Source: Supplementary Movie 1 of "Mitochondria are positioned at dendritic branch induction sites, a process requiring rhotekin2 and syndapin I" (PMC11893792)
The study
The authors film mitochondria in the dendrites of young rat hippocampal neurons growing in culture, and test whether two proteins, rhotekin2 and syndapin I, affect mitochondria and dendrite shape.

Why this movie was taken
It is a control example. The neuron was transfected at day 4 in culture with a scrambled (non-targeting) RNAi plasmid and imaged live at day 7. Red is farnesylated mCherry, which marks the plasma membrane and so the cell's outline. White is MitoTracker, which labels mitochondria. For a 120 s analysis window, a computer-drawn spot and coloured trajectory lines are added to show tracked mitochondrial position; these are not fluorescence. It is a single-panel animation made in Imaris from spinning disc z-stacks. In the methods a full stack was taken every 10 s; the animation plays at 24 frames per second, so many frames are near repeats. No clock is visible. The meaning of the printed "2", the white dot near it and the white line at the bottom is unsure; further illustration elements were added.

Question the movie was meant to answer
Where are mitochondria, and how do they move, in relation to the shape of the dendrite over time?

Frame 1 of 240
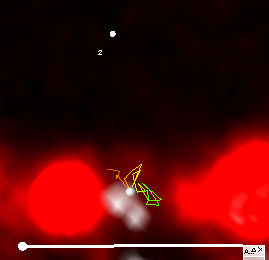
This young hippocampal neuron is building its dendrites, and its mitochondria must be placed along them to supply ATP and buffer calcium locally. In neurons generally, kinesin and dynein, linked to mitochondria through Miro and TRAK, carry them along microtubules of mixed polarity in dendrites, while anchoring and actin hold many in place. Syndapin I is a membrane-curving F-BAR protein that gathers at the base of nascent dendritic protrusions [PMC8282341], and rhotekin is an effector of the GTPase Rho [PMC6073136]. The study asks whether such membrane-cytoskeleton regulators couple mitochondria to dendrite shape. Scrambled RNAi should leave both proteins intact, making this the baseline.

The farnesylated mCherry outlines one continuous stretch of dendrite: two bright swellings joined by a dimmer shaft whose membrane signal stays several-fold above background and whose edge runs on almost straight. A two-lobed MitoTracker body, one elongated mitochondrion or two touching, lies in that shaft against one swelling; weaker mitochondrial signal overlaps the other. It falls inside the labelled outline, so it probably belongs to this dendrite, although MitoTracker also stains untransfected neighbours that could lie above or below.

The track, apparently drawn ahead of time, doubles back repeatedly within a small area, suggesting local wandering rather than a sustained motor-driven run. One frame cannot yet show movement or a change in dendrite shape.

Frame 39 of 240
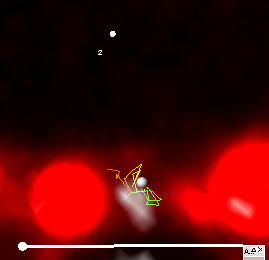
The mitochondrion stays in the dim shaft between the swellings and repeatedly changes form without travelling along the dendrite. Its MitoTracker signal goes from two lobes to a continuous body, briefly spreads into short projections at one end, then becomes a slimmer rod, ending slightly farther from the neighbouring swelling. The continuous rod favours one elongated, bending mitochondrion over two touching ones, although brief fusion or rotation in depth would look similar at this resolution.

The tracking spot moves toward the opposite swelling and then turns back. It swings farther than the mitochondrial body and often sits at its edge, so its path should not be read as whole-organelle transport. Local tethering, or opposing pulls by kinesin and dynein, could give such confined motion; neither is visible here.

Both swellings and the straight edge of the shaft between them keep their shape, so in this control dendrite the mitochondrion's remodelling brings no clear change in outline yet. Mitochondrial signal over the far swelling fades and returns, probably through depth or masking by the membrane signal.

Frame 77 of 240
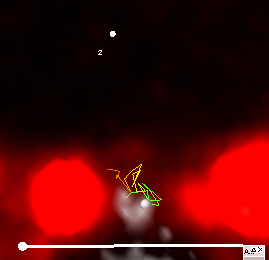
The shaft membrane facing the mitochondrion begins, very faintly, to bulge outward. The mCherry signal just beyond the shaft edge is at its earlier level until about frame 52, then rises slightly and forms a low mound by the end, beside the mitochondrion and less so on either side. This could be the start of a dendritic protrusion, but at this size it is close to the noise.

Beneath it the mitochondrion keeps remodelling in place. Its MitoTracker signal lengthens into a kinked body, shortens and dims, then curves into a crescent. A flexible organelle held at one or more points while motors or actin pull elsewhere could bend this way, although tilting in depth would also shorten and dim it. The tracked position swings toward the opposite swelling about as far as before and then turns back, ending on one arm of the crescent, so part of its excursion probably reflects changing shape rather than transport.

A small, separate mitochondrial body is now distinct beyond the crescent, near the far edge of the shaft. A fainter body already lay off the mitochondrion's dim tail one step earlier. Fission is possible, but no connecting neck is seen, and it may instead come from the mitochondria just outside the labelled dendrite.

Both swellings stay nearly unchanged.

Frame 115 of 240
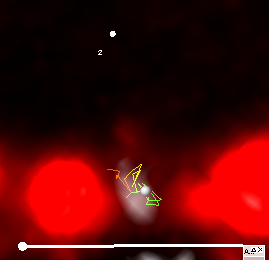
The dendrite now starts a protrusion exactly where the mitochondrion sits. The mound of mCherry-marked membrane becomes obvious while the mitochondrion is compact, then extends from the shaft by about half a mitochondrial length, and ends slightly shorter and leaning. It is several-fold brighter than background, and no neighbouring stretch of shaft edge does this. Such outgrowths are usually driven by actin assembly; in the same kind of neuron syndapin I and actin nucleators gather at the site up to a minute before the protrusion [PMC8282341]. None of these is labelled here.

The mitochondrion was at this place for many stacks before the membrane rose, so it did not arrive in response. Its crescent gathers into a bright, compact, two-lobed body, becomes a slim rod, and then a longer, dimmer one whose nearer end reaches toward the protrusion's base but stays within the shaft. The membrane advances before this reach, which argues against the mitochondrion pushing it out. Tilting in depth could also account for some of the change in length.

In the compact phase the mitochondrion touches or overlaps the small neighbouring body, which is no longer distinct once the rod forms. Fusion is possible, but so is overlap or loss from view. The swellings hold their form, and the tracked position again shows no net transport along the dendrite.

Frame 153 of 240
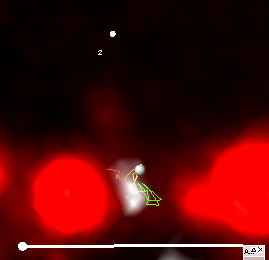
The young protrusion probes outward in an advance, a retreat and a second advance, reaching about one mitochondrial length beyond the shaft. Its mCherry signal is well above background though weaker than the shaft, and it swings as it goes: its base slides along the shaft toward the nearer swelling by over a third of a mitochondrial length. This is how an exploring, probably actin-driven filopodium behaves, and many such protrusions in developing neurons are transient [PMC4559444].

The mitochondrion does not yet follow the base along the dendrite, but its body drifts across the shaft toward the side that is protruding. Meanwhile it gathers into a bright, rounded body with a faint tail, spreads out, and ends with two bright spots in its deeper half and a dim, broadened end facing the protrusion. Matrix bunching, folding or tilting in depth could each concentrate MitoTracker this way; with the body still continuous, the two spots do not show fission. The deeper end moves too, so any tether is probably loose or changing.

The protrusion advances once while the mitochondrion is compact and once while it is spread, so its growth does not keep step with mitochondrial shape. The tracked position moves to the mitochondrion's end nearest the protrusion, across rather than along the dendrite. The swellings stay largely stable.

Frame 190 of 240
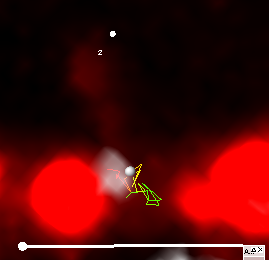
The protrusion lengthens fastest now, becoming a continuous thin process about two mitochondrial lengths long, and the mitochondrion moves under its base. The largest single advance comes in the first step after frame 153; the process then leans over the nearer swelling and straightens, ending with a thinner-looking shaft and a broader far end. This strengthens the reading of a filopodium-like, probably actin-driven outgrowth that could become a branch.

The mitochondrion shifts as a whole, by less than half its length, along the shaft toward the nearer swelling and farther toward the protruding side. The protrusion's base had already moved that way, so here the mitochondrion follows the membrane rather than leading it. A short motor-driven step, capture by microtubules or actin near the base, or a pull on a loose tether could do this. On the way it gathers into a bright compact body, stretches into a rod along the swelling, and becomes broader and much dimmer; spreading or tilting in depth probably explains the dimming, though a change in MitoTracker retention cannot be excluded. It does not enter the process.

In other neurons mitochondria are required for normal branching and become enriched at branch points as dendrites mature [PMC4749546], but this proximity shows no causal link. The tracked position at one point lies outside the mitochondrial body, so it misses much of the shift. Both swellings stay largely unchanged.

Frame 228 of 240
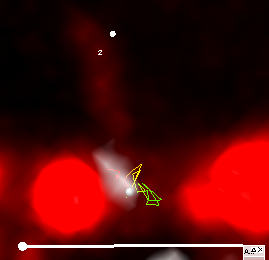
The process holds its length and then grows again, while the mitochondrion stays at its base. It barely advances in the first step, then extends farther in the next two, ending as the longest and most continuous outgrowth so far, clearly longer than two mitochondrial lengths. The base slides a little toward the nearer swelling and back, and the mitochondrion shifts the same way each time. They could share a tether or cytoskeletal pull, or both could be carried by a local movement of the shaft.

The mitochondrion gathers into a compact, very bright body, dims as it loosens, then stretches into a rod whose deeper end reaches back into the shaft between the swellings. Because its MitoTracker signal recovers so strongly, the earlier dimming was probably spreading or tilting in depth rather than lasting loss of dye or membrane potential. The main advance comes as it loosens and elongates, whereas an earlier one came while it was compact, so neither form consistently goes with growth. The end facing the process stops at the shaft edge without visibly entering; local ATP supply or calcium buffering there is possible but untested.

The tracked position rejoins the mitochondrion and moves to its deeper part, so this step again partly reflects shape change. The swellings hold their form.

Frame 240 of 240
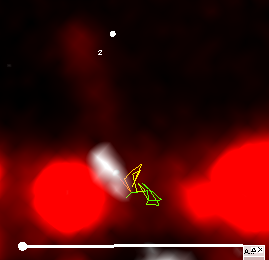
The process stops advancing and draws back slightly, and the mitochondrion ends the movie at its base. The outgrowth straightens its lean, its shaft dims near the dendrite and its far end broadens, as an actin-based process might while swaying or leaving focus, but it still stands about two mitochondrial lengths out. Its base slides toward the nearer swelling, and the mitochondrion shifts the same way. MitoTracker brightens strongly in the end facing the process as the other end draws back. Matrix bunching or tilting in depth could explain this, and the recovered signal again argues against lasting depolarization. The tracked position moves up the body with this redistribution.

Over the whole movie, this control mitochondrion occupies one short piece of shaft, a protrusion starts from the membrane facing it, and the mitochondrion then moves across the shaft and under the base without leaving the site. It was there before the membrane rose, so it could support initiation; later the base moves first and the mitochondrion follows, so the membrane or its cytoskeleton may also position the mitochondrion. Loose tethering fits both. One example cannot show that the mitochondrion drives branching, or that this process would become a lasting branch.

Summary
Dendritic mitochondria supply ATP and buffer calcium locally; in neurons generally, microtubule motors move them while tethers hold many in place. In this control neuron the mCherry-marked membrane forms one continuous dendrite, with a dimmer shaft between two swellings, and one elongated mitochondrion sits in that shaft throughout. It bends, gathers and extends (two lobes at frame 1, crescent at 77, long rod at 115, compact soon after) without travelling along the dendrite. The shaft membrane facing it begins to bulge at about frame 77, is a clear protrusion by 102, advances and retreats until 153, then lengthens quickly into a thin process that is longest at 228, about two mitochondrial lengths, and slightly shorter at 240. From about 115 the mitochondrion drifts across the shaft toward the protruding side, in total about a third of the shaft's width, and between 153 and 190 it also steps along the shaft to lie beneath the base. The swellings barely change. The movie holds 21 different stacks; 10 s apart they span about 200 s, with roughly two minutes from first bulge to longest process, but no clock confirms this.

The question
Answered for one event. The mitochondrion lies in the shaft at the site where a new dendritic protrusion starts, and it was there for at least seven stacks (about a minute) before the membrane first rose. Its movement is mostly shape change within that site (frames 1, 77, 115). Once the protrusion explores, its base slides toward the nearer swelling first (127 to 153) and the mitochondrion follows (153 to 190), staying at the base without visibly entering the process (228, 240). The mitochondrion thus precedes initiation at the site, while its later fine positioning follows the membrane. Protrusion growth does not keep step with compact or extended mitochondrial form. No protein, actin or microtubule is labelled, so cause is not shown, and overlap in projection does not fully prove that the mitochondrion is inside the labelled dendrite.

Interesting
First, the protrusion arises facing a mitochondrion already in place. The mitochondrion could supply ATP or buffer calcium for actin assembly, a shared scaffold could hold both, or the match could be chance. I am confident of the order, unsure of the cause. Removing mitochondria from chosen shaft segments with light-controlled motors and counting new protrusions would test it.

Second, the base moves before the mitochondrion, and late in the movie the two shift together. Growing actin or microtubules at the base might capture it, or the local shaft might move. Confidence is moderate for the order and low for the mechanism. Labelling actin and microtubules during initiation would separate these.

Third, the mitochondrion alternates between compact, bright and broad, dim forms. Tethered pulling, matrix bunching or depth tilt could cause this, while the recovered brightness argues against lasting depolarization. I am confident of the changes, unsure of the cause. Faster volumetric imaging with a potential-independent matrix marker and a potential dye would separate these.

